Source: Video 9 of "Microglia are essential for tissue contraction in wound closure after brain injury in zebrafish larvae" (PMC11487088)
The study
The authors stab the optic tectum of 4-day-old zebrafish larvae with a fine insect pin, film the wound live over the following day, and ask how the tissue closes and what microglia, the brain's resident immune cells, do in it.

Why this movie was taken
A two-photon laser (800 nm, 5 × 1 µm target region) was aimed at a contact between a microglial cell and an astrocytic process in an injured, living larva, about one day after the stab. No drug treatment is mentioned for this movie. Red is mpeg1:mCherry, marking microglia; green is her4.3:GFP-F, a membrane-bound GFP marking astrocytic (radial glial) processes. It is a single optical plane, filmed for high time resolution: 0.65 s between frames, 101 frames, clock 00:00 to 01:05 (min:s). Scale bar 10 µm. It is not stated whether the first frame precedes the cut. Text labels were added to some frames by the authors.

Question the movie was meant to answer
What, if anything, happens to the microglial cell and the astrocytic process when their contact is cut, and how fast?

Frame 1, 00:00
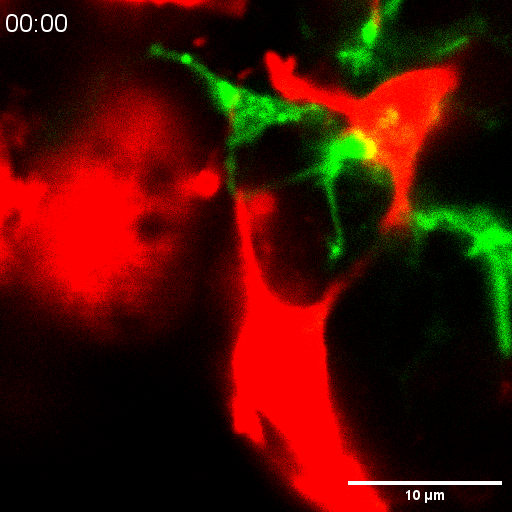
Microglia and the processes of radial astrocytes share the injured tectum here, and the cut asks whether their junction carries mechanical tension. Microglia are motile phagocytes whose actin-rich processes probe and engulf debris, and in principle actomyosin could let them pull on whatever they adhere to. Radial astrocytes span the tectum with long, thin processes that help hold the tissue together. If a contact is under load, severing it should make the two sides spring apart within seconds; if it is slack, they should stay roughly in place.

At this moment the cells appear connected. The large mCherry-positive microglial cell extends a straight, tapering arm about 6 µm long, whose tip meets a thin GFP-F-labelled astrocytic strand end to end. The strand continues in line toward a thicker, knotted part of the process, a shape that would suit a pulled link but does not prove tension. A second microglial cell abuts a bright astrocytic swelling; the overlapping signal there could be close contact or astrocytic membrane being taken up. Another microglial cell, mostly out of focus, contains dark round spaces, probably vacuoles or phagosomes. No gap is visible at the end-to-end contact, so if this is the target, it has probably not yet been cut.

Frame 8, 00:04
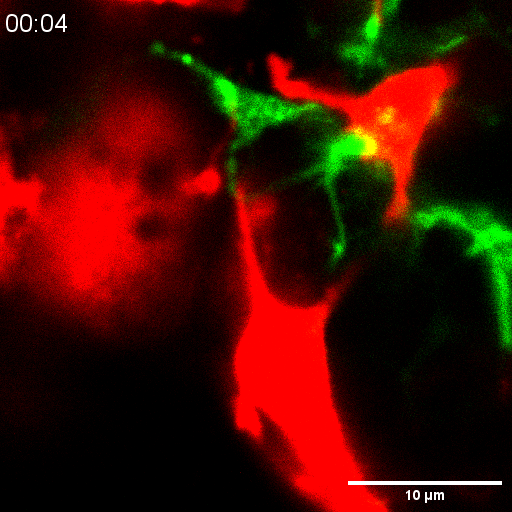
The microglial cell and the astrocytic strand stay joined over these four seconds, so the movie shows no sign yet of a severed, recoiling link. The tapering mCherry-positive arm still meets the GFP-F-labelled strand end to end, and both keep their length and straightness. That steadiness fits either a slack contact or a loaded one whose pull is balanced, since tension at equilibrium produces no motion until something breaks.

The second microglial cell keeps its contact with the astrocytic swelling, and the overlapping signal there neither grows nor moves inward, so there is no visible engulfment on this timescale. The large microglial cell also sends out a fainter side branch, which at first reaches almost to the lower process of the second microglial cell and then seems to shorten from its far end. Because mCherry falls by about 12–16% throughout the field, fading or a slight depth change explains this better than retraction. A fine mCherry thread beside the astrocytic strand was there from the start and only shifts its outline. This interval mainly sets the baseline against which any recoil can be judged.

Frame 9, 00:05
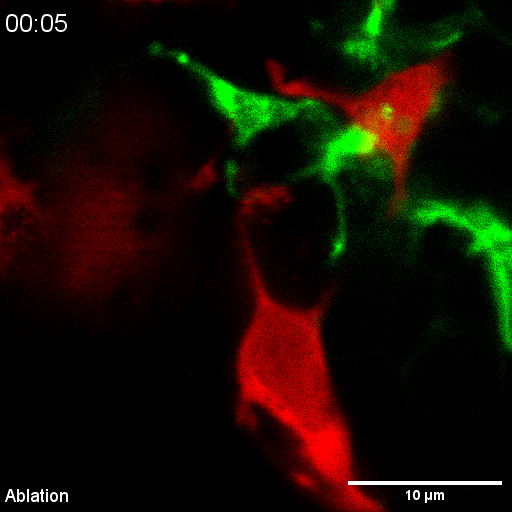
The laser cut is now being made, and the microglial cell and astrocytic process have not sprung apart in this first moment. The microglial arm still runs up to the lower end of the GFP-F-labelled strand, and the cell body behind it has barely moved. If the link was under load, it is either not fully severed yet or has only begun to relax; viscous drag from surrounding tissue could also slow any recoil.

The junction itself has changed. A band of mCherry signal about 3 µm wide now lies across the arm's tip, where only a faint patch was visible before. It could be disrupted microglial cytoplasm, a neighbouring process or laser-induced emission. The strand also looks interrupted just below the thicker astrocytic process, which could be early damage or a slight focus shift.

mCherry dims in every microglial cell, even distant ones, while GFP-F persists, so the arm's thinner look is not evidence of shrinkage.

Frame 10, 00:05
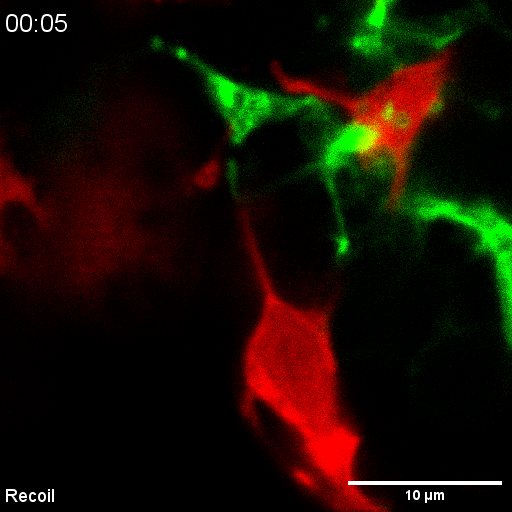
The large microglial cell shifts within about a second of the cut, but neither it nor its arm springs back. The cell body and the base of the arm move by roughly 0.5 µm, almost entirely across the arm rather than backward along it, which is not the direction in which a released pull would carry them. The cell's rear and an astrocytic process well away from the cut move about 0.2–0.3 µm the same way, so about half of this is tissue movement. The thick astrocytic process shifts about 0.3 µm away from the arm, but astrocytic tissue beyond it moves that far forward too. The authors label this phase recoil; the displacement so far does not establish it.

The arm stays straight and ends within about 0.3 µm of the faint GFP-F-labelled strand, so there is no sudden gap and some membrane or cytoskeleton may still bridge them. The clearest break lies higher, between the strand and the thick process, though it could be a focus change.

The mCherry-channel band across the arm's tip has vanished within a frame, so laser-induced emission now seems likelier than the displaced cytoplasm or neighbouring process I suggested.

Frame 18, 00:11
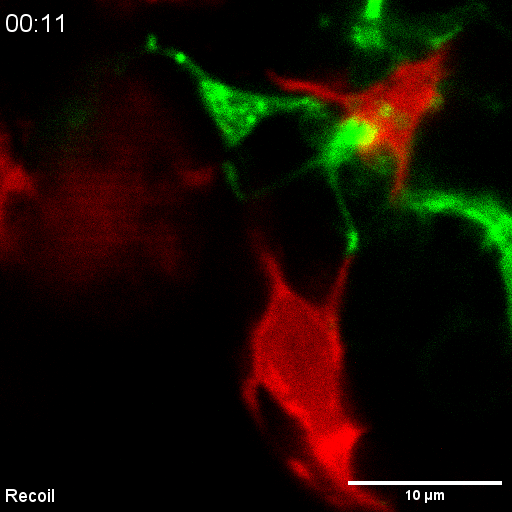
The microglial arm now separates from the astrocytic strand, at a nearly steady pace rather than in an elastic snap. The visible, in-plane part of the mCherry-positive arm shortens from about 6.5 to 4 µm, and the gap widens from about 0.3 to 2 µm at roughly 0.3 µm/s. After a cut, the first recoil speed is taken to scale with tension (PMC10366990), and a damped elastic link should move fastest at first and then slow; this retreat hardly slows. Weak tension, slow retraction of the arm or a tilt of its tip out of the plane would all fit, and the blurred signal left along the arm's old course favours some tilt.

The cell body does not retreat. It shifts about 0.5 µm diagonally toward the side branch and the astrocytes, with the second microglial cell and nearby astrocytic swelling creeping forward by only 0.15–0.3 µm.

The astrocytic side barely springs back: the strand's lower end stays near its old position, still bent where it meets a thin process from the swelling. Meanwhile the side branch emerges and meets the beaded end of another GFP-F strand, which bends outward with the cell. Because the branch was visible before the cut, it was probably brought back into focus rather than newly grown. It may now carry load the severed arm once balanced.

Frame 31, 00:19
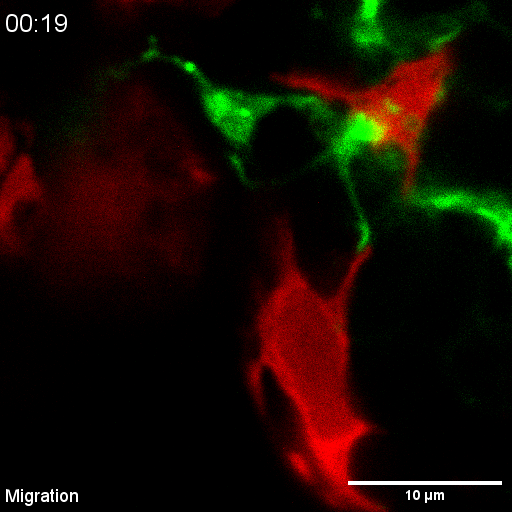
The severed microglial arm stops retreating and reaches out again within this interval. Its gap from the astrocytic strand widens to about 3 µm at 00:13–00:15, then narrows to about 2 µm by 00:19 as the mCherry-positive tip advances. The turn comes about 9 s after the cut, just before the authors' label changes to migration. The cell could be re-extending the arm, or the arm could be tilting back into the plane. It has not yet reattached.

The front half of the cell also moves about 0.8 µm toward the astrocytes, gradually rather than in a jump, while its rear hardly moves, so the cell stretches. The astrocytic swelling and second microglial cell shift about 0.4–0.7 µm in a similar direction, so much of this is shared tissue movement rather than crawling.

The side branch stays joined to the beaded GFP-F strand, lengthens slightly and bends outward with it. A pull through this attachment is possible, but shared movement would look much the same.

The strand's lower end rises by nearly 1 µm and its bend opens, while the thick process stays almost in place, so the strand may be springing back slowly after all. It again appears continuous with the thick process, making the earlier break there more likely a focus change than damage.

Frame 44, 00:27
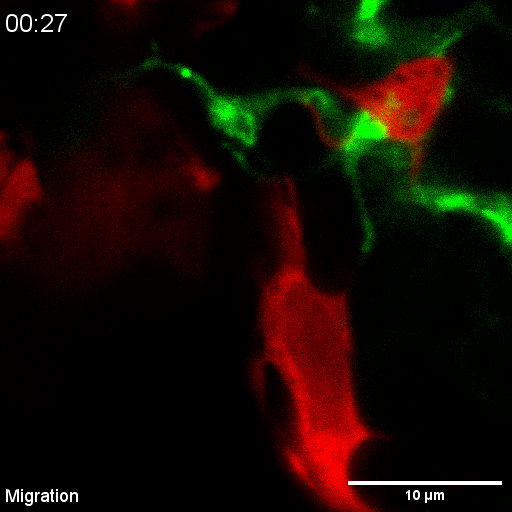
The large microglial cell's severed arm keeps reaching back until it meets astrocytic membrane, while its other link fades from view. Over eight seconds the mCherry-positive arm lengthens by about 2.7 µm, steadily and then more slowly, and from about 00:25 its tip comes within 0.5 µm of the faint GFP-F-labelled process below the dark round space, overlapping it by 00:27. This is the first candidate for re-contact, about 20 s after the cut. Yet 0.3 µm/s is about 20 µm/min, against roughly 4 µm/min for mouse microglial processes growing toward a laser lesion in brain slices (PMC4634193). The arm also returns about as fast as it withdrew. Much of it was therefore probably already there and came back into the optical plane, so part of the earlier shortening was probably tilt too.

The same shift in depth explains other gradual changes: the second microglial cell's upper process dims as a thin mCherry thread appears beside the astrocytic swelling.

The side branch fades from the plane, yet the beaded strand's end hardly moves and the cell body does not spring back. A loaded link that broke should recoil, so either the branch remains attached out of focus or it carried less load than I proposed.

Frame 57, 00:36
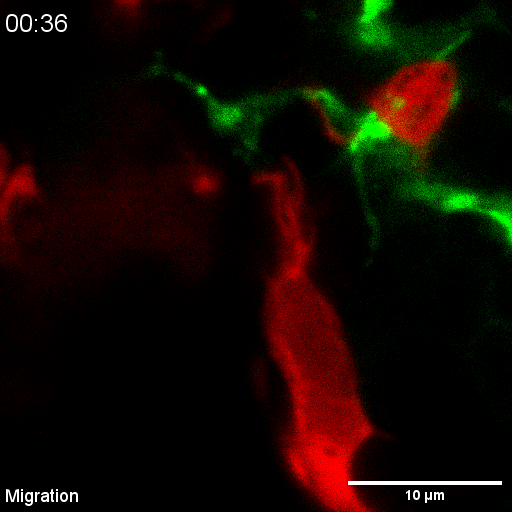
The large microglial cell keeps advancing its returning arm and now splits the end, with one tip curving along the dark round space and the other turning sideways toward the thick astrocytic process. The first tip gains about 1.3 µm over nine seconds, roughly half the earlier rate, while the cell body barely advances, so this is protrusion more than whole-cell migration. Actin-driven probing is plausible, but the sideways tip was faintly present before it sharpened, so refocusing probably contributes.

The body's front shoulder, where the side branch arose, smooths into a taper. That fits loss of this attachment or its tilt out of the plane. The beaded GFP-F strand shows no recoil, further weakening my idea that it carried much load.

The candidate contact from 00:27 is still there. The GFP-F process looks fainter, but a patch of it persists over the microglial end, well above the GFP signal of the cell body, so the two remain together or lie one above the other. The sideways tip, by contrast, stops about 1 µm short of the brighter membrane of the thick process. The second microglial cell's upper process also disappears, consistent with continuing drift in depth.

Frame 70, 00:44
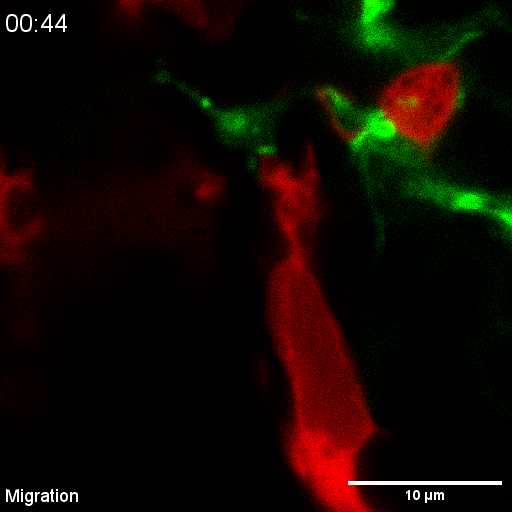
The large microglial cell now meets the thick astrocytic process, about 37–39 s after the cut, and spreads its arm's end into a broad, two-pronged front. The sideways tip thickens and turns forward by about 1.3 µm, closing the gap I measured at 00:36. By about 00:42 to 00:44 it abuts a small GFP-F-bright spot at the lower edge of the thick process. This is a clearer candidate for re-contact than the faint overlap that began near 00:26, although one optical plane cannot show adhesion in either place. The other prong moves nearly 2 µm, curving into the dark round space outlined by astrocytic membrane.

The astrocytic process helps close the gap: it shifts about 0.7 µm toward the microglia. That movement begins before the two touch, so a pull through this new contact cannot have started it, though the earlier overlap leaves a pull there possible.

The arm's neck narrows to about 1 µm as its end widens, while the cell's rear stays put. Cytoplasm may be flowing into an actin-driven front, but the spot and the wider end emerge gradually, so refocusing probably contributes.

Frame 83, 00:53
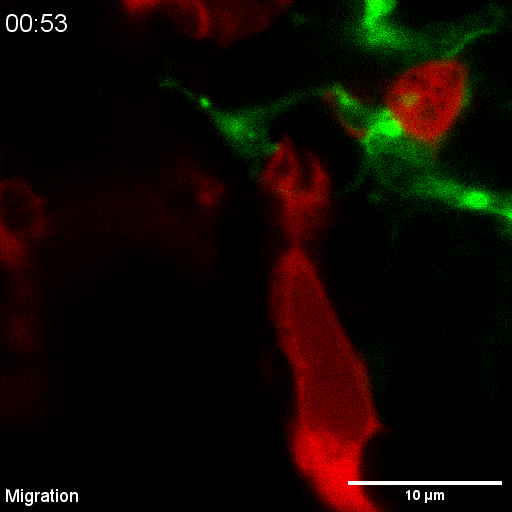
The large microglial cell holds its new position against the astrocytic side and reshapes its front rather than moving its body. The prong that reached the GFP-F spot extends nearly 2 µm along the edge of the thick process, while the spot shifts only about 0.6 µm and loses half its brightness, so the prong slides past it and keeps the spot against its flank. The other prong shortens and bows outward, so the front now outlines two dark pockets. These could be ruffles, vacuoles or the start of a phagocytic cup, but no cargo is visibly taken up.

A thin GFP-F process now curves from the astrocytic swelling around the dark space and continues as a faint line across the base of the microglial front, which suggests a second contact. The process above that space also stands out as a continuous rim, so the space, about 6.5 µm across, may be an unlabelled cell wrapped in astrocytic membrane. The prongs reach beyond the lower rim, so the microglial cell may be pushing between the wrapping and the cell, or may lie partly above or below it.

The neck dims while the body shifts little more than the surrounding tissue, and another microglial cell enters view, so changing depth still contributes.

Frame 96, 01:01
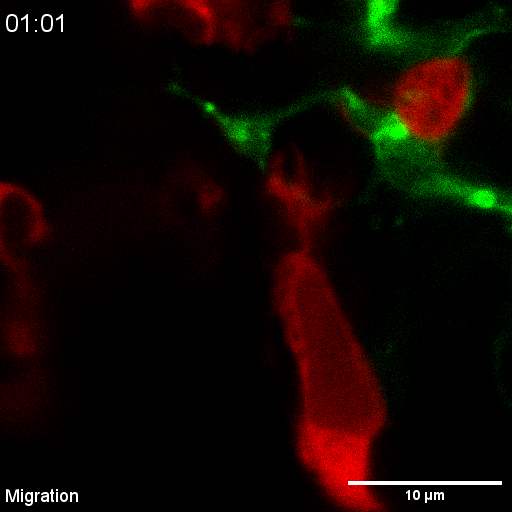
The large microglial cell keeps its front beside the astrocytic side but gains no further ground; its inner prong draws back by about 1 µm. The outer prong fades gradually, so its pocket opens into the dark round space, and the front becomes a shallow cup along that space's lower edge. The pocket was therefore not a sealed vacuole. The space still looks 6–7 µm wide, which would suit an unlabelled cell body. The microglial cell may be probing or starting to engulf it, but no uptake is visible.

The inner prong still abuts the thick process's lower edge, although the GFP-F spot there has faded. The thin GFP-F process persists around the side of the space and across the base of the cup, where its signal stays far above that of the microglial body. The second contact I suggested therefore remains a good candidate, with overlap in depth as the alternative.

The neck lengthens and dims at about the same width, while the body blunts and shifts about 0.4 µm with the astrocytes, so this is mostly shared drift, not migration. Other microglia change in brightness and outline too, so much of the prong's loss may come from changing depth. One optical plane cannot show whether the renewed contact bears load.

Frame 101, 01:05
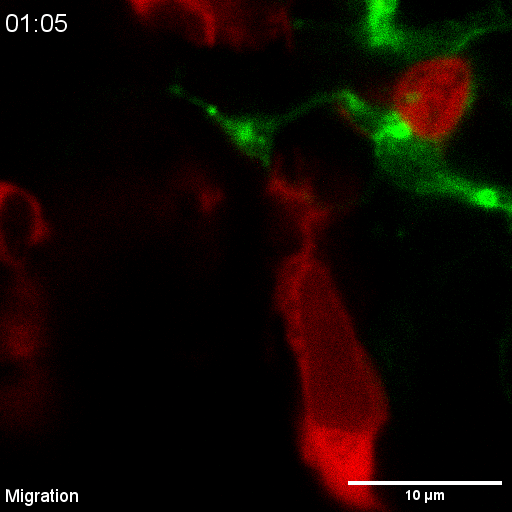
The large microglial cell holds its place beside the astrocytic process to the end of the movie, about a minute after the cut. Its inner prong still meets the process's lower tip but dims along with the rest of the cup, a thin line of GFP-F still runs across the cup's base, and no uptake of the dark round space is visible. The neck stays thin but continuous, and the cell neither blebs nor collapses, so it apparently survived the cut. Its rim still outlines the dim interior compartment that has been visible since about 00:27–00:36 and reaches almost to the neck, possibly a large vacuole or the nucleus. The thick astrocytic process shifts only about 0.2 µm.

Inside the second microglial cell's outline, a small GFP-F spot sharpens slightly, but it has been there since the start and is now dimmer than it was. It could be ingested astrocytic membrane, taken up before the cut, or membrane lying just above or below.

Overall, the cut was followed by a slow separation of up to about 3 µm by 00:14, a return to astrocytic membrane from about 00:26, and a clearer contact by 00:44. Active reaching is plausible, but changing depth keeps both tension and migration unproven here.

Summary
Microglia and radial astrocytes touch through thin processes in the injured tectum, where adhesion plus actomyosin could transmit pull. At 00:00–00:04 the large microglial cell's tapering arm met an astrocytic strand end to end, and neither moved. The laser acted at about 00:05. Within a second, the cell body shifted about 0.5 µm across the arm, about half of it shared with the tissue, and no sudden gap opened. The arm then withdrew from view at a steady 0.3 µm/s, leaving a gap of about 2 µm at 00:11 and 3 µm at 00:13–00:15, while the cell body crept toward the astrocytes rather than away. The arm then turned and came back at about the same speed, overlapping a faint astrocytic process from about 00:26; that is faster than microglial processes are known to grow, so some of it had probably returned to the focal plane. It split at 00:36 and, by 00:42–00:44, abutted the thick astrocytic process, which had itself moved closer. From 00:53 to 01:05 the microglial front reshaped into a shallow cup crossed by a thin line of astrocytic membrane. The cell stayed continuous and did not bleb. Whether it crawled, was pulled or drifted in depth remains unresolved.

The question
Partly. After the cut, the microglial arm and astrocytic strand separated slowly, by up to about 3 µm over 8–9 s, then met astrocytic membrane again, first as a faint overlap about 20 s after the cut and more clearly at 37–39 s. There was no large snap, the cell body did not retreat, and the withdrawal hardly slowed with time, so a strongly loaded elastic link is not shown; weak tension, arm retraction and tilt out of the plane all fit. The return fits active reaching, yet at about 20 µm/min it is some five times the speed measured for mouse microglial processes approaching a laser lesion (PMC4634193), so refocusing and tissue movement contribute. In the study's other ablation movie, projected through 10 µm of depth, the arm was gone by the next 15-s frame and took about two minutes to reach the astrocytes again, which supports withdrawal and return as a real response but suggests a slower return. A single cut in one optical plane, without an off-target or slack-contact control here, cannot prove tension, directed migration or restored adhesion.

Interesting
1. The thick astrocytic process moves roughly 2 µm toward the microglial cell between 00:05 and 01:05, while the astrocytic swelling moves about 3 µm, mainly sideways. Uniform in-plane drift cannot explain this; tissue deformation, rotation or astrocytic contraction could. Moderate confidence in the movement, low in its cause. Test with fast volumetric imaging, off-target cuts and astrocyte-specific myosin inhibition.

2. Small GFP-F-positive spots, one ring-like at 00:05, lie within the second microglial cell's outline from the first frame, and one remains, dimmer, at 01:05. They could be phagosomes holding astrocytic membrane taken up before the cut, implying that microglia trim the processes they contact. Moderate to low confidence, since overlap in depth is possible. Test with z-stacks and a lysosomal or phagosomal marker.

3. The large microglial cell shows a bounded, dim interior from about 00:27–00:36, about 10 µm long and 4 µm wide by 01:05. This could be a giant vacuole or the nucleus, brought into focus as depth changed. Low confidence. Test with nuclear and vacuolar-membrane labels, following it before and after cutting.

